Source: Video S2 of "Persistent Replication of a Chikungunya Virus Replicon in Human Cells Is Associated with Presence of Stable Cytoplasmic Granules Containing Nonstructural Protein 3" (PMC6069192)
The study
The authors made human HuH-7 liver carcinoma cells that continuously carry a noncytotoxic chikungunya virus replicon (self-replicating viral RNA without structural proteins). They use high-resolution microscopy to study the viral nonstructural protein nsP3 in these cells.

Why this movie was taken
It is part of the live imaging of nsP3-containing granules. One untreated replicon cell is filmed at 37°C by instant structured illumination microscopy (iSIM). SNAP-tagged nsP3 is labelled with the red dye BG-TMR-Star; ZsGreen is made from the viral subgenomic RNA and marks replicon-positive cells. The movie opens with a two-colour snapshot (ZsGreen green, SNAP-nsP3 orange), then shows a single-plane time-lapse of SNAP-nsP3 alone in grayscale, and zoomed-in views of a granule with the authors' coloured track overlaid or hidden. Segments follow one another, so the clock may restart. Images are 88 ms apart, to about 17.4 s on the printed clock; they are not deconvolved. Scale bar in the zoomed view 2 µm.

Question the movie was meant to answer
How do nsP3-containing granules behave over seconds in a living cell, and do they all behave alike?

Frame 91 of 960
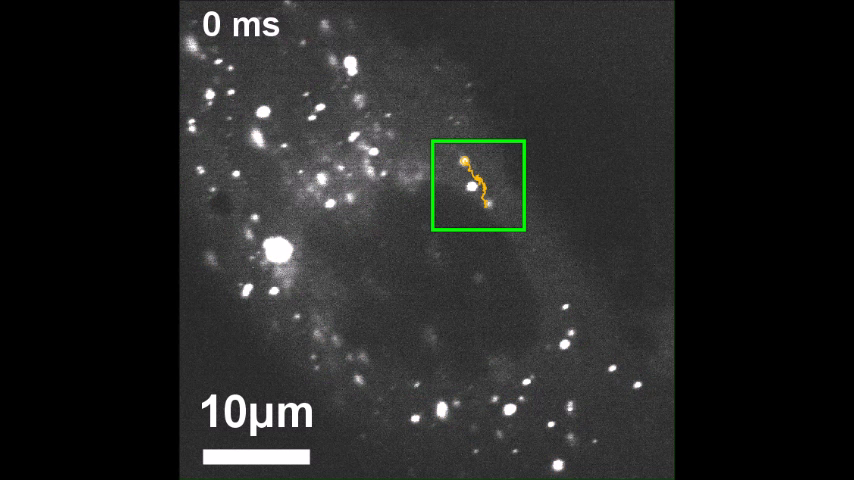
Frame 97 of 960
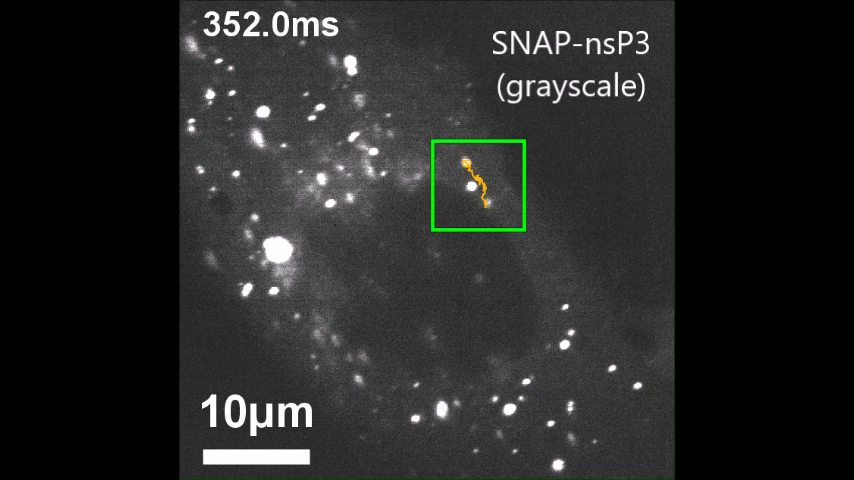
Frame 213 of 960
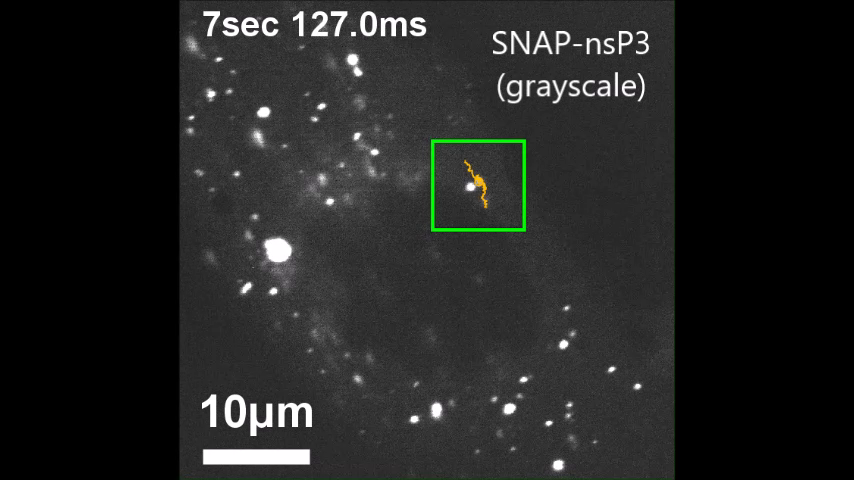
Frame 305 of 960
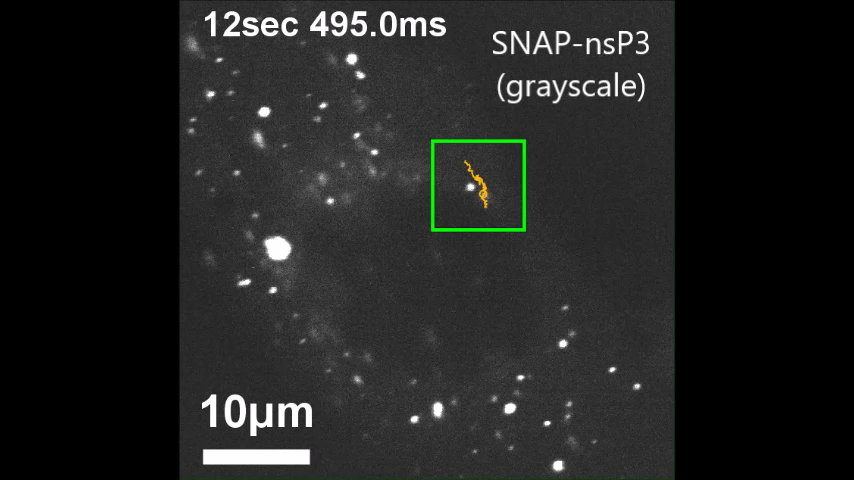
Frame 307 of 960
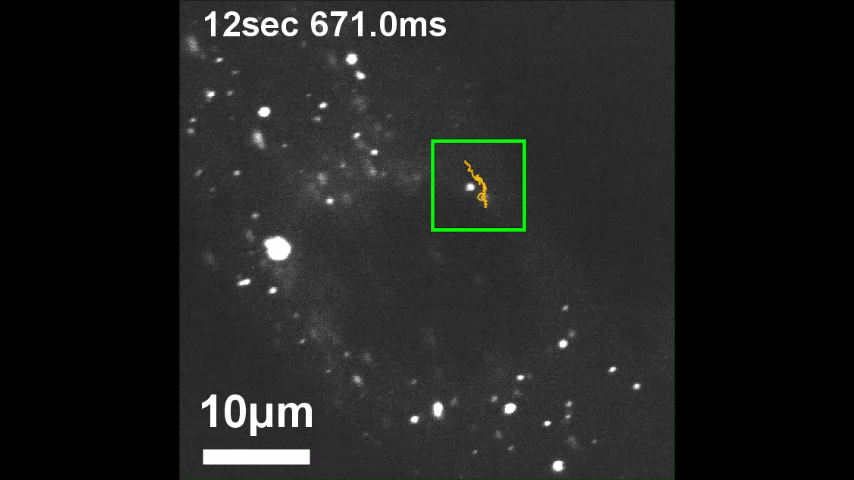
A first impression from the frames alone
One nsP3 granule runs, stalls reversibly for about 6 s, then runs on in the same direction while its neighbour stays put. Seen: the traveller averages about 0.5 µm/s to about 4 s, stays in a small zone to about 10 s, then resumes the same general heading at about 0.4-0.8 µm/s. The neighbour shifts only 0.1-0.2 µm. Established: these speeds are within the range of microtubule motors. Inference: keeping the heading and speed after the stall suggests the granule stayed linked to the same filament, or to one of similar polarity, instead of detaching fully and starting again at random. This is the movie's main result, but the memory of direction across the stall is worth quantifying.

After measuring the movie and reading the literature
Viral granule pauses, backs up, then goes on
One granule of viral protein in one living cell runs, slows for about five seconds while backing up half a micrometre, then runs on in roughly the same direction, as cargo in cells commonly does; why it keeps its direction was not tested.

What cannot be decided comes first. None of the movies opened labels or removes a filament, blocks a motor or records depth, so the proposed cause, a lasting link to one filament, is untested.

The event itself is real: one granule, once, in one cell. It runs at 0.52 µm/s for 4.4 s, slows for about 5 s, then runs at 0.55 µm/s from 10 to 13.4 s; the neighbour shifts 0.2-0.3 µm. Subtracting the neighbour's motion changes little. 'Stays in a small zone' is right, but the granule is not still: it backs up about 0.5 µm before going on. After 12 s it overlaps a third, blurred granule and the end of its track is less secure.

I first suspected that the pause was mainly movement out of the focal plane past the parked neighbour. The granule does dim and widen early in the slow phase, and a synthetic test rules out fit cross-talk. Further checks spoke against the idea as a full explanation. The granule is also blurred while running fast, is sharp in the second half of the slow phase, and its speed and width are uncorrelated, r = 0.14. Track 3 of Video S3 pauses bright and sharp, about 3 µm from its nearest bright neighbour by eye. Both ideas are lowered accordingly.

The turn across the slow phase is 8-36°. Immediate heading is roughly kept in 3 of 3 clear run-hesitate-run cases (S2, Track 3 at 12°, Track 10 at about 15°). That hints at persistence, but the tracks were chosen by the authors, Track 10's hesitation is under a second, and only 2 of 7 scored tracks contain a pause of at least 0.7 s between runs faster than 0.3 µm/s. Against it, Track 3 turns 128° soon afterwards, and slow segments of Tracks 7 and 8 turn 50° and 148°. The narrow strip of cytoplasm could also hold the heading. Persistence in these few tracks is therefore suggestive; its cause is open.

The source paper shows this in kind: static and moving granules, 'intermittent bursts of speed', Fig. 6A and Table 2. S2's own track matches no iSIM row of Table 2, and pauses are not analysed in the passages read. The nearest opened work, on axonal mitochondria, already reports continuing in the same direction after at least 77% of pauses, and vesicle pauses have been described as motor-engaged. What remains is one more cargo showing familiar stop-and-go motion.

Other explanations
1. Stayed linked to the same filament, or one of like polarity (first reader): about 35%. For: equal speeds; heading kept in 3 of 3 clear cases. Against: 34° turn between whole runs, 0.5 µm back-up, later 128° turn in Track 3. Seen: heading. Untested: filament.
2. Guidance by restricted space rather than one filament: about 30%, not exclusive of 1. For: narrow cytoplasm. Against: run 2 bends away from the run-1 axis by about 34°.
3. Parked neighbour acts as obstacle: about 10%. For: slow phase begins at 0.85 µm from it. Against: contact not shown; Track 3 pauses with the nearest bright granule about 3 µm away, by eye.
4. Stall is movement in z seen in projection: about 15%, first half only. For: defocus at 4.4-7 s. Against: at 7.4-9.5 s it is slow and sharp; speed and width uncorrelated; Track 3 pauses while bright and sharp, and is blurred while running at about 2.2 s.
5. Stage or cell drift: rejected; subtracting the neighbour leaves runs and pause.
6. Swap onto the third granule: rejected up to about 12 s, possible later.
7. Passive diffusion throughout: under 5%; two straight, steady runs of about 2 µm.

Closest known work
Nearest opened: PMC6579510. Mitochondria in zebrafish axons continue in the same direction after a pause with probability 77% or higher, and pause more often near a stationary mitochondrion. Same: run, pause, same direction. Differs: organelle, one-dimensional axon. Left as new: only that an nsP3 granule in a liver-derived cell does it too.
PMC6069192 (source, opened): same granules, bursts of speed; no pause or heading analysis found.
PMC12937800 (opened): vesicle pauses in cultured cells are active, motor-engaged states; different cargo.
PMC10662051 (abstract only): vesicles carrying opposing motors show runs, pauses and reversals.
PMC2897599 (tried, not open): Semliki Forest virus replication complexes, actin- and microtubule-dependent transport, known by title; whether it is the source's ref. 51 is inference.
PMC6594655, PMC5515888 (passages read): no such granule motility in what was returned.

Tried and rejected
- Defocus as the explanation of the stall: tested and cut back. Width and speed uncorrelated (r = 0.14), blurred during fast phases, sharp in the second half of the slow phase; Track 3 pauses in focus.
- Neighbour as roadblock: cut back, because Track 3 pauses about 3 µm from the nearest bright granule by eye. The automatic nearest-granule distances of a check pick up printed labels and are not used.
- Drift subtraction: event survives. Fit cross-talk: rejected by synthetic test.
- Automatic pause detector, 0.2 µm/s over 0.9 s: finds only fragments of the S2 slow phase (authors' track 5.5-6.3 s, turn 90°; my fit 5.8-7.4 s, turn 139°; neighbour-subtracted, 170° and 69°). These went against a kept heading, but their before and after windows lie largely inside the slow phase, so run-to-run windows were used instead.
- Tracks 2 and 9 were too short or sparse to score; Tracks 5 and 6 were not extracted. Two Track 7 and one Track 4 pauses are terminal, at a track's start or end.
- Nuclear-edge tangent: contour leaked outside; overlay used by eye only.
- S6 extraction: too sparse for pause and turn statistics; its reversal counts are not used.
- File time in S3-S5 runs about 20% slow against the printed clock; rescaled by 0.833 in checks, not in a check.

